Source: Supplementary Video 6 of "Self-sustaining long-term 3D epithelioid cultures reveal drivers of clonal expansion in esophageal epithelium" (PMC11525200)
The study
The authors grow sheets of mouse esophageal epithelium ("epithelioids") on permeable membrane inserts, kept without passaging. The cultures are layered, with a basal layer and suprabasal layers above. They use them to study long-term cell behaviour and competition between cells.

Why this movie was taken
It is part of the lineage tracing. Cells from Rosa26 confetti/confetti mice were treated in culture with adenovirus carrying Cre recombinase, which switches on a heritable fluorescent colour that a cell passes to its descendants. No driver mutation was introduced on purpose and no drug is described. The same region of one culture was imaged repeatedly with an Incucyte system (x4 objective). Green and red are confetti labels; the paper does not say which proteins are shown, or whether dark areas are unlabelled cells or colours not displayed. Single panel, 7 frames, labelled 0 weeks (first) to 24 weeks (last); whether week 0 is Cre treatment or the start of imaging is unclear. Scale bar 1 mm.

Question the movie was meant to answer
How does the arrangement of differently coloured cells in the culture change, if at all, over months?

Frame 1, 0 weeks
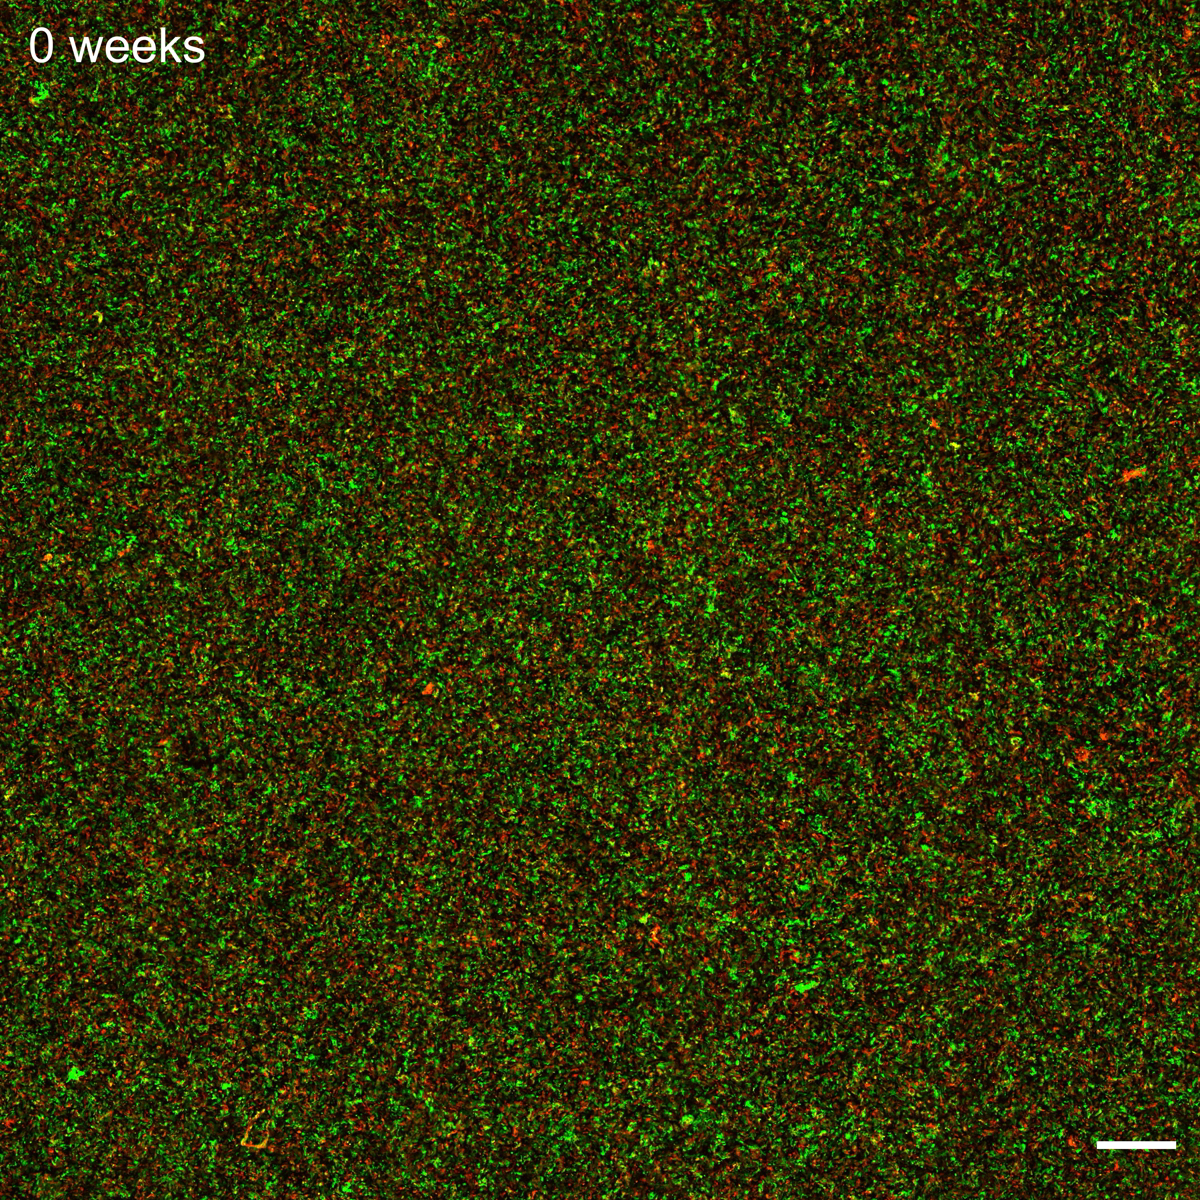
This epithelioid is a self-renewing sheet of mouse esophageal keratinocytes. In the esophagus, basal cells divide, and their daughters either stay basal or differentiate, move into the suprabasal layers and are shed. Each loss is balanced by a nearby division, so clones compete for a fixed basal area: many die out while survivors widen, even if all cells are equally fit. Cre has recombined the confetti locus in individual cells, giving each a permanent, inherited label, and the experiment asks whether the same turnover sorts these labels over months without passaging.

At week 0 the labelled lineages are finely intermingled. Both displayed labels form tiny specks, probably single cells or very small groups, scattered across a field about 15 mm wide with no large single-label territory, as expected if Cre acted at random in many cells and few divisions have followed. Some specks carry both signals; these could be cells whose two confetti alleles recombined differently, or differently labelled cells stacked in separate layers or blurred together at x4. Dark gaps may hold unlabelled cells or undisplayed labels, so they need not be holes. With so many founders packed together, neighbours sharing a label are often unrelated, so a patch here is not necessarily a clone.

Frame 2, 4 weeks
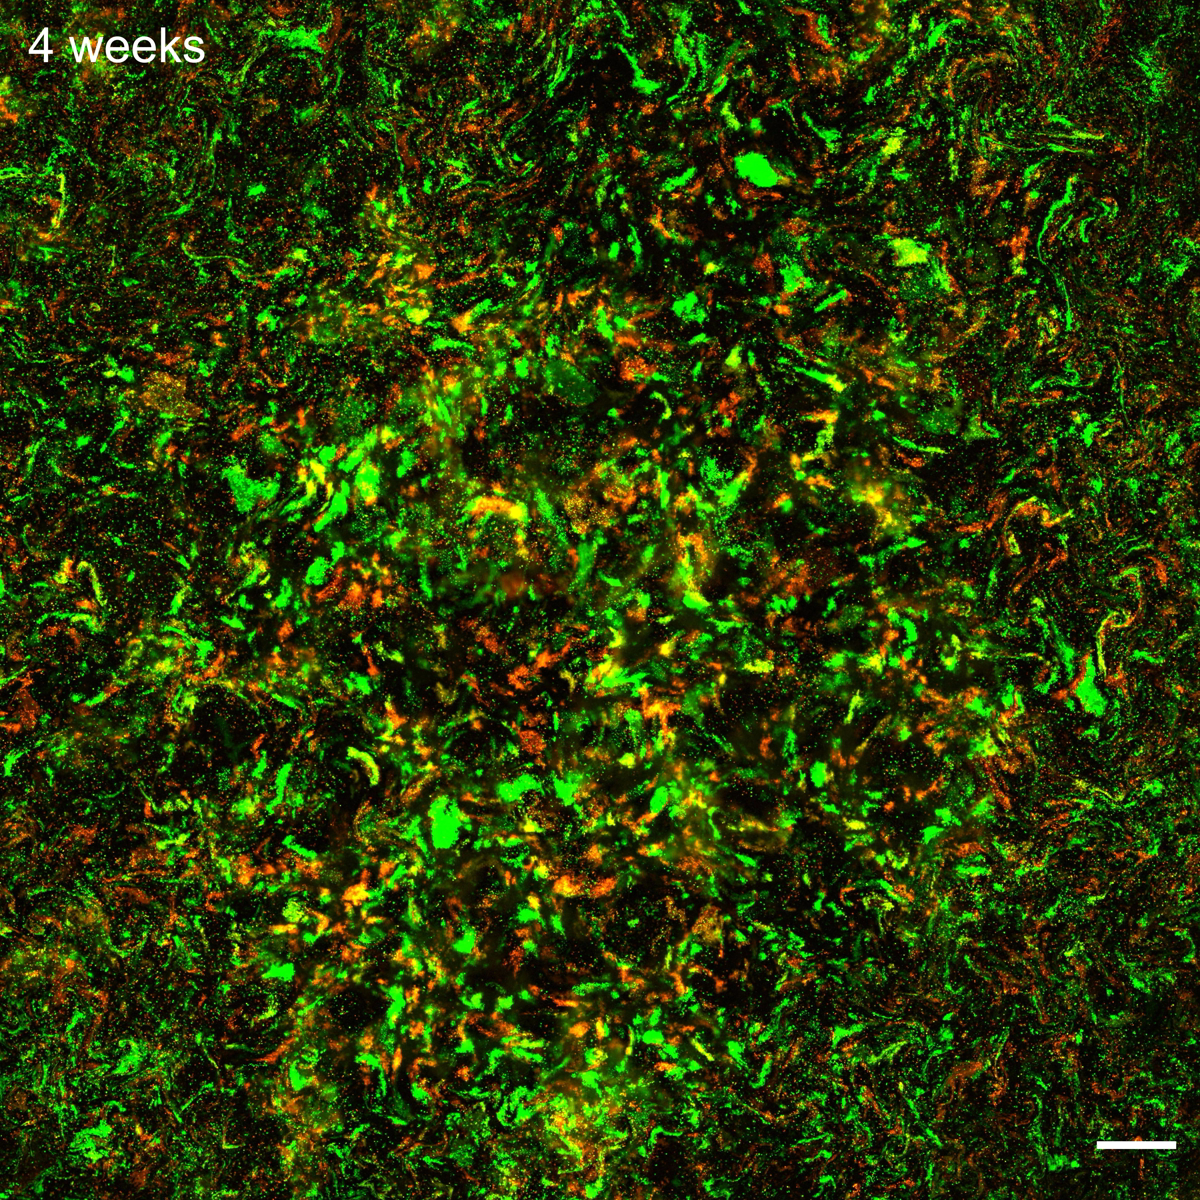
Over four weeks the keratinocytes have sorted from a fine mosaic into larger same-label patches, each probably carried by a lineage that replaced its neighbours, though merging of like-labelled clones must contribute. The largest compact patch is about 0.4 by 0.7 mm, room for perhaps thousands of basal cells. That seems large for one balanced clone in four weeks, so merging, an early phase of net growth or a proliferative advantage may have helped. Both labels persist, with no clear winner.

The cells have probably also moved collectively: toward the edges of the field, patches are drawn into thin, curved streaks and swirls, as if the sheet had flowed and sheared its clones, while centrally many are broader. Isolated labelled specks between patches could be small surviving clones or dispersed cells. Wider dark areas suggest unlabelled or undisplayed lineages expanded too, although display scaling may differ. Hazy central signal probably comes from stacked, out-of-focus layers.

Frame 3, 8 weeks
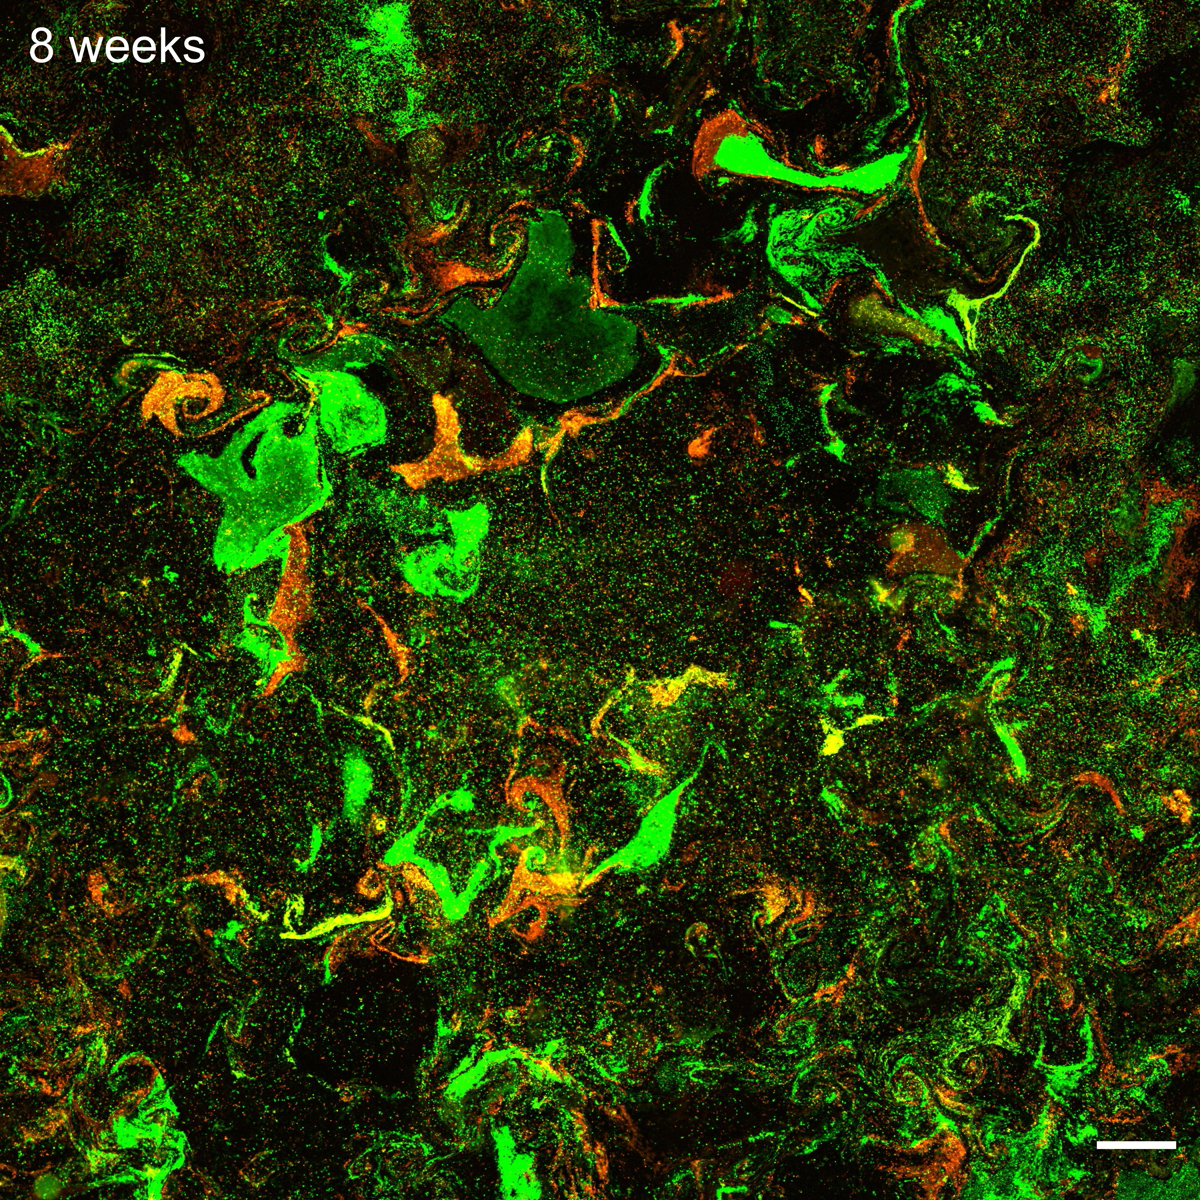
The epithelioid has coarsened sharply: most of the small patches of week 4 have gone, leaving far fewer, much larger same-label territories, the widest nearly 2.5 mm across. Drift alone would struggle to produce this in four weeks, so a few lineages probably carry a proliferative advantage, perhaps from spontaneous changes in culture. The largest, dimly labelled territory may descend from a faint patch about 0.6 mm wide there at week 4, but the gap is too long to be sure.

Its rounded border is flanked by thin strands of the other label, as if expansion had squeezed its neighbours. Other patches taper to points or curl into spirals, so collective flow now reshapes clones, and unlabelled or undisplayed lineages probably press between them.

Specks of both labels also lie over solid patches, so many are probably suprabasal cells or shed remnants in another layer, rather than the small surviving clones I suggested earlier.

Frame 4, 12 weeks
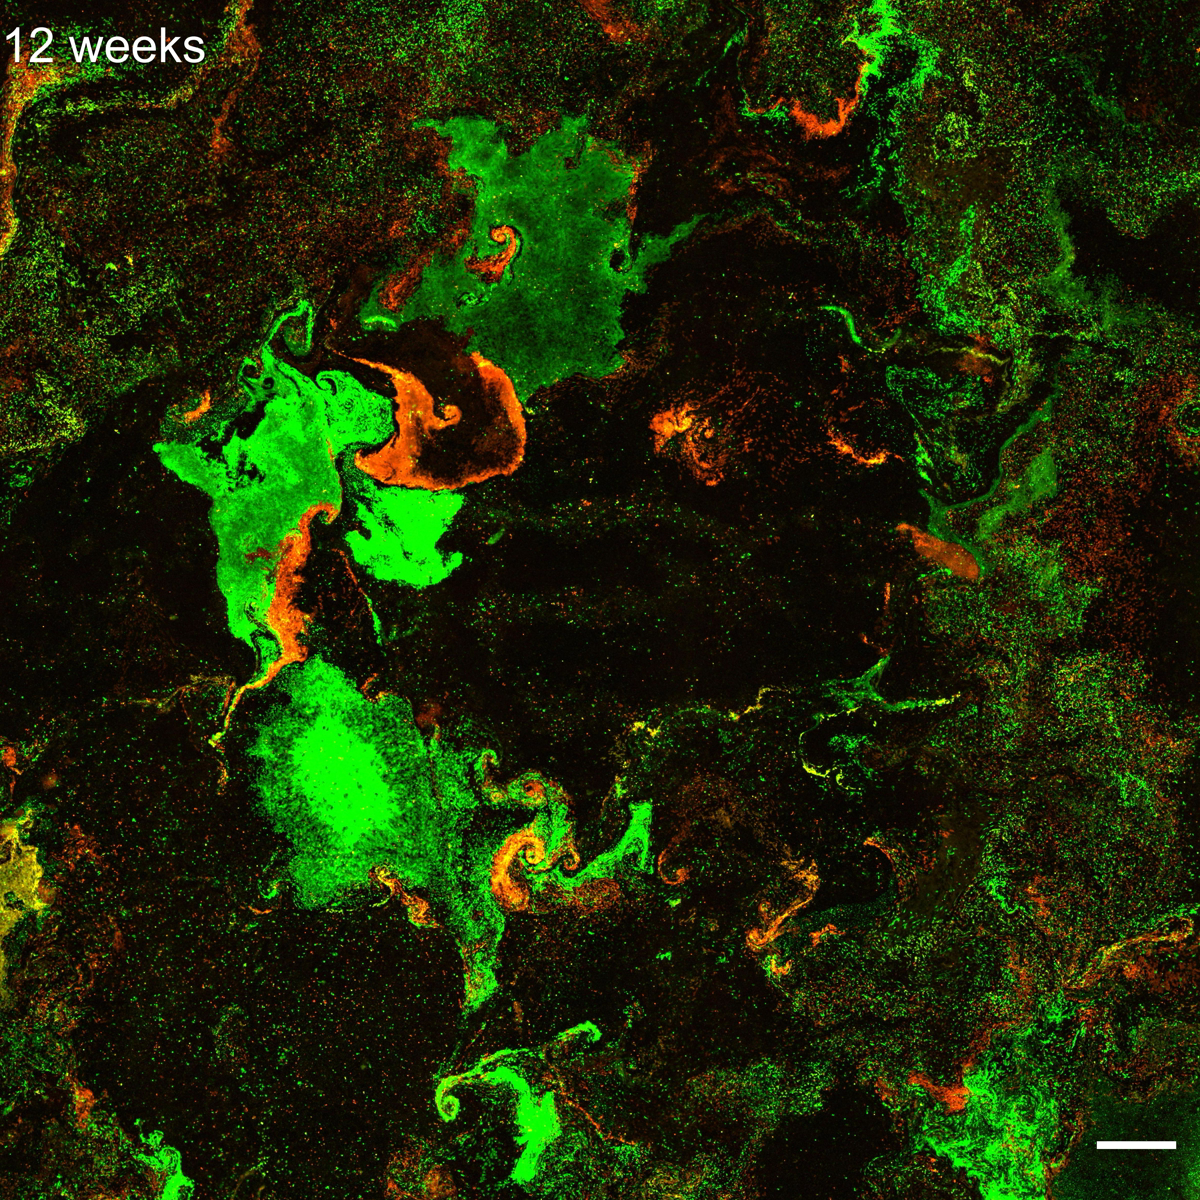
A few lineages keep taking over the sheet. The clearest case is a lineage left of centre that was a soft-edged patch about 0.3 by 0.8 mm at week 8. If it is the same patch, it now covers roughly 2 by 3 mm, with a dense core and a grainy halo, an increase of at least tenfold. That is hard to get by drift, so faster division or less differentiation is likely, though merging with nearby like-labelled patches may contribute. The halo suggests its cells infiltrate their neighbours, unless it is overlying suprabasal progeny.

Just above it, a cluster of territories kept its arrangement, so flow there is modest. The large dim territory has roughly doubled in area, from about 3.5 to 7 mm², and its smooth border is now ragged.

The comet-shaped patch toward the far edge is gone, displaced or replaced. Wide dark areas, where labelled specks fell to about a third in the middle of the sheet, suggest undisplayed lineages expanded and overlying labelled cells were shed. Finely mixed peripheral regions kept most or all of their specks over the same interval, so display scaling is unlikely to explain the loss, although cell loss is possible, and takeover is uneven.

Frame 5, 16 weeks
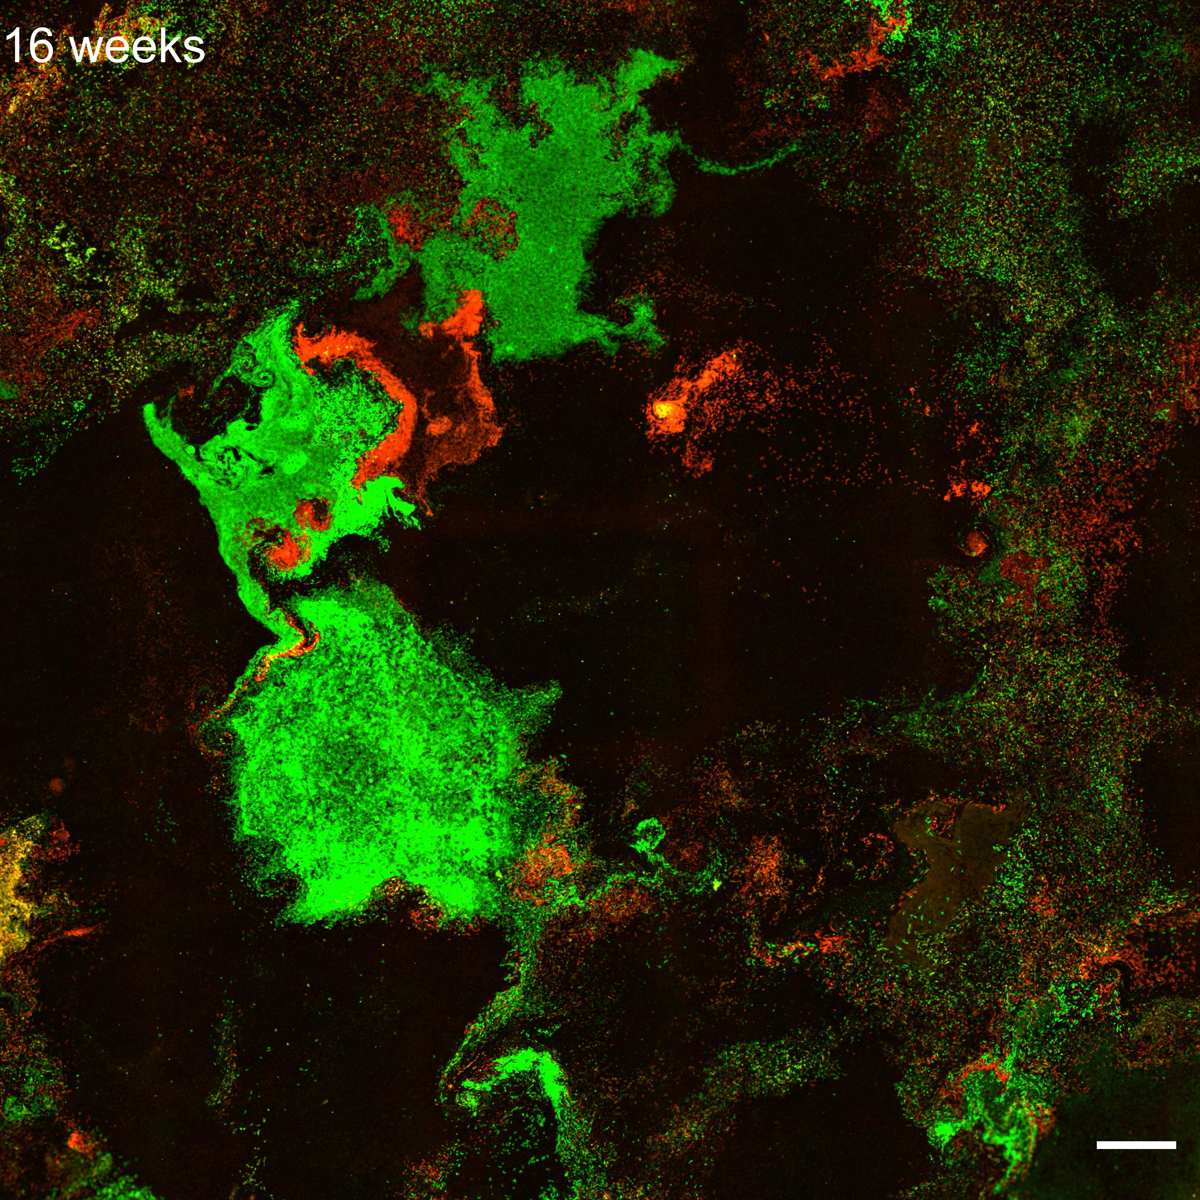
The fast-growing lower lineage is still spreading, but more slowly: it now spans about 4.2 by 4.3 mm, roughly a doubling of area to 12 mm² after a tenfold or greater rise. Its halo has filled with labelled cells while the dense core has thinned, so its cells probably intermixed with and replaced their neighbours within the basal layer. That weakens the idea that the halo was overlying progeny.

Its front has advanced toward the cluster above, where a separate like-labelled patch has joined the neighbouring territory, and a long strip of the other label is now apparently a folded strand and rounded remnants. Flow there is no longer modest, and fusion makes patch size a poor measure of clone size.

The large dim territory has shifted about 0.6 mm away from the cluster and become deeply indented, growing by only about a fifth. Strands and specks have nearly vanished from the central dark area. Labelled specks have also largely cleared from the ground beyond the lower lineage, on the side away from the cluster, while finely mixed peripheral regions kept most of theirs. Undisplayed lineages probably occupy both areas, since keratinocytes usually close bare gaps quickly.

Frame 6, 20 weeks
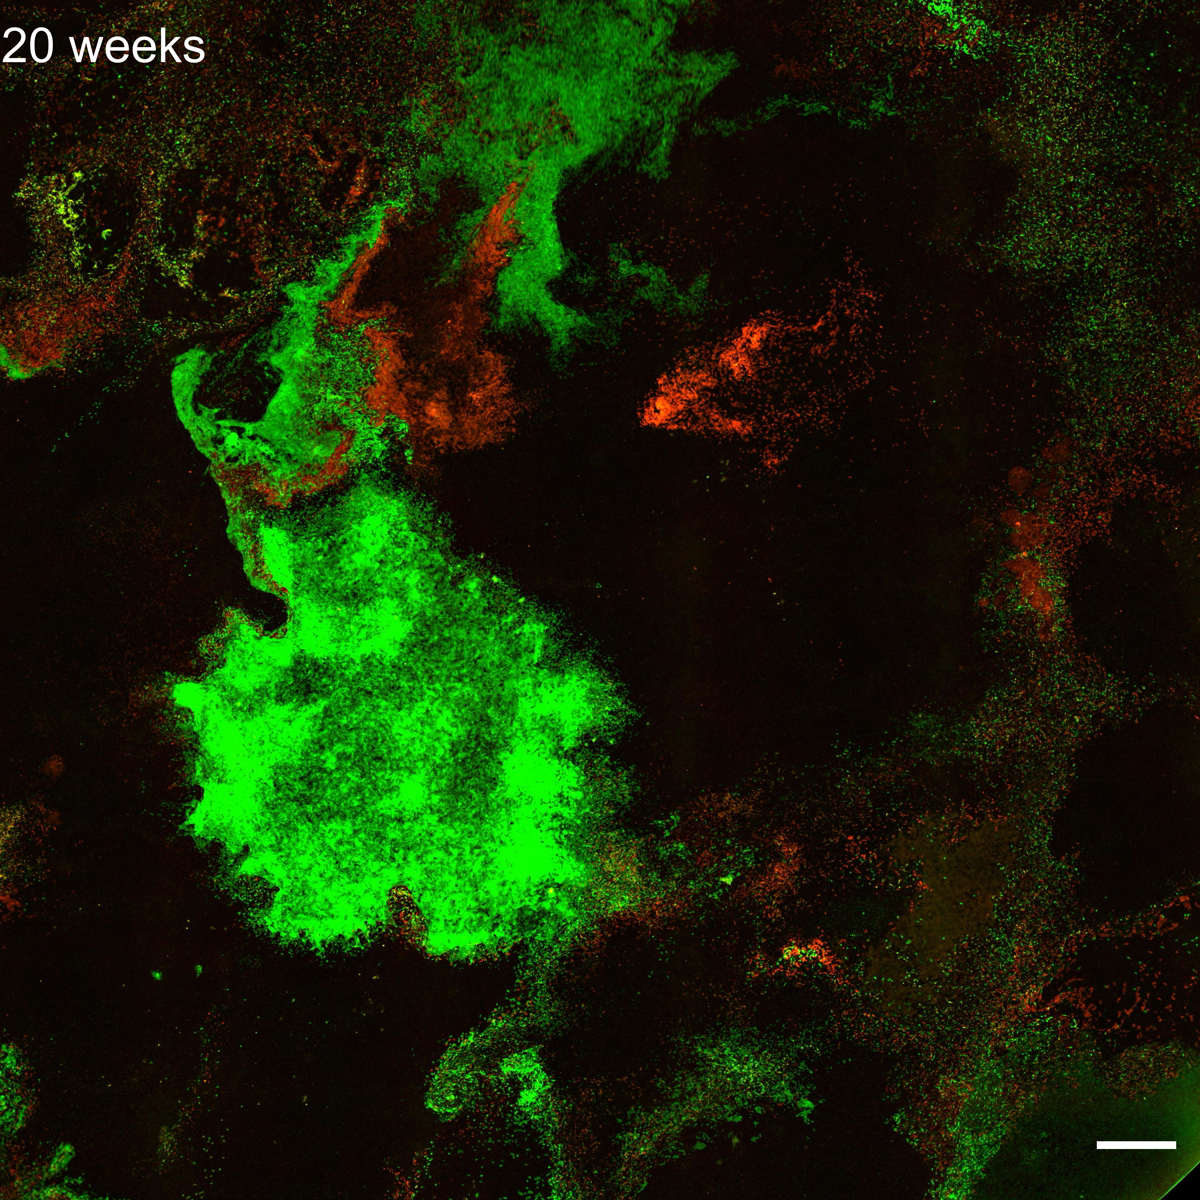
The dominant lineage is still winning ground: its territory has grown from about 4.2 by 4.3 mm to 5.9 by 6.2 mm, so its area has nearly doubled again, from about 12 to 24 mm². Its margins moved about 0.75 mm per side on average, similar to the previous interval, as expected if the front advances at a roughly constant speed. Only about a tenth of the newly gained ground carried the same label before, so merging with visible patches explains little of the gain.

Advance is uneven. The front closed the dark gap toward the upper cluster, which is now compressed and displaced away, its rounded remnants of the other label replaced by a strip along the boundary. That suggests pushing as well as cell replacement. Along the far margin, progress was small, and a notch of mixed cells persists, perhaps locally competitive neighbours. Scattered cells at the front still suggest infiltration. New bright areas inside may be denser or thicker epithelium.

Other-label patches, including an isolated one in the dark area, have also broadened, through growth or dispersal, so this lineage is not the only one gaining.

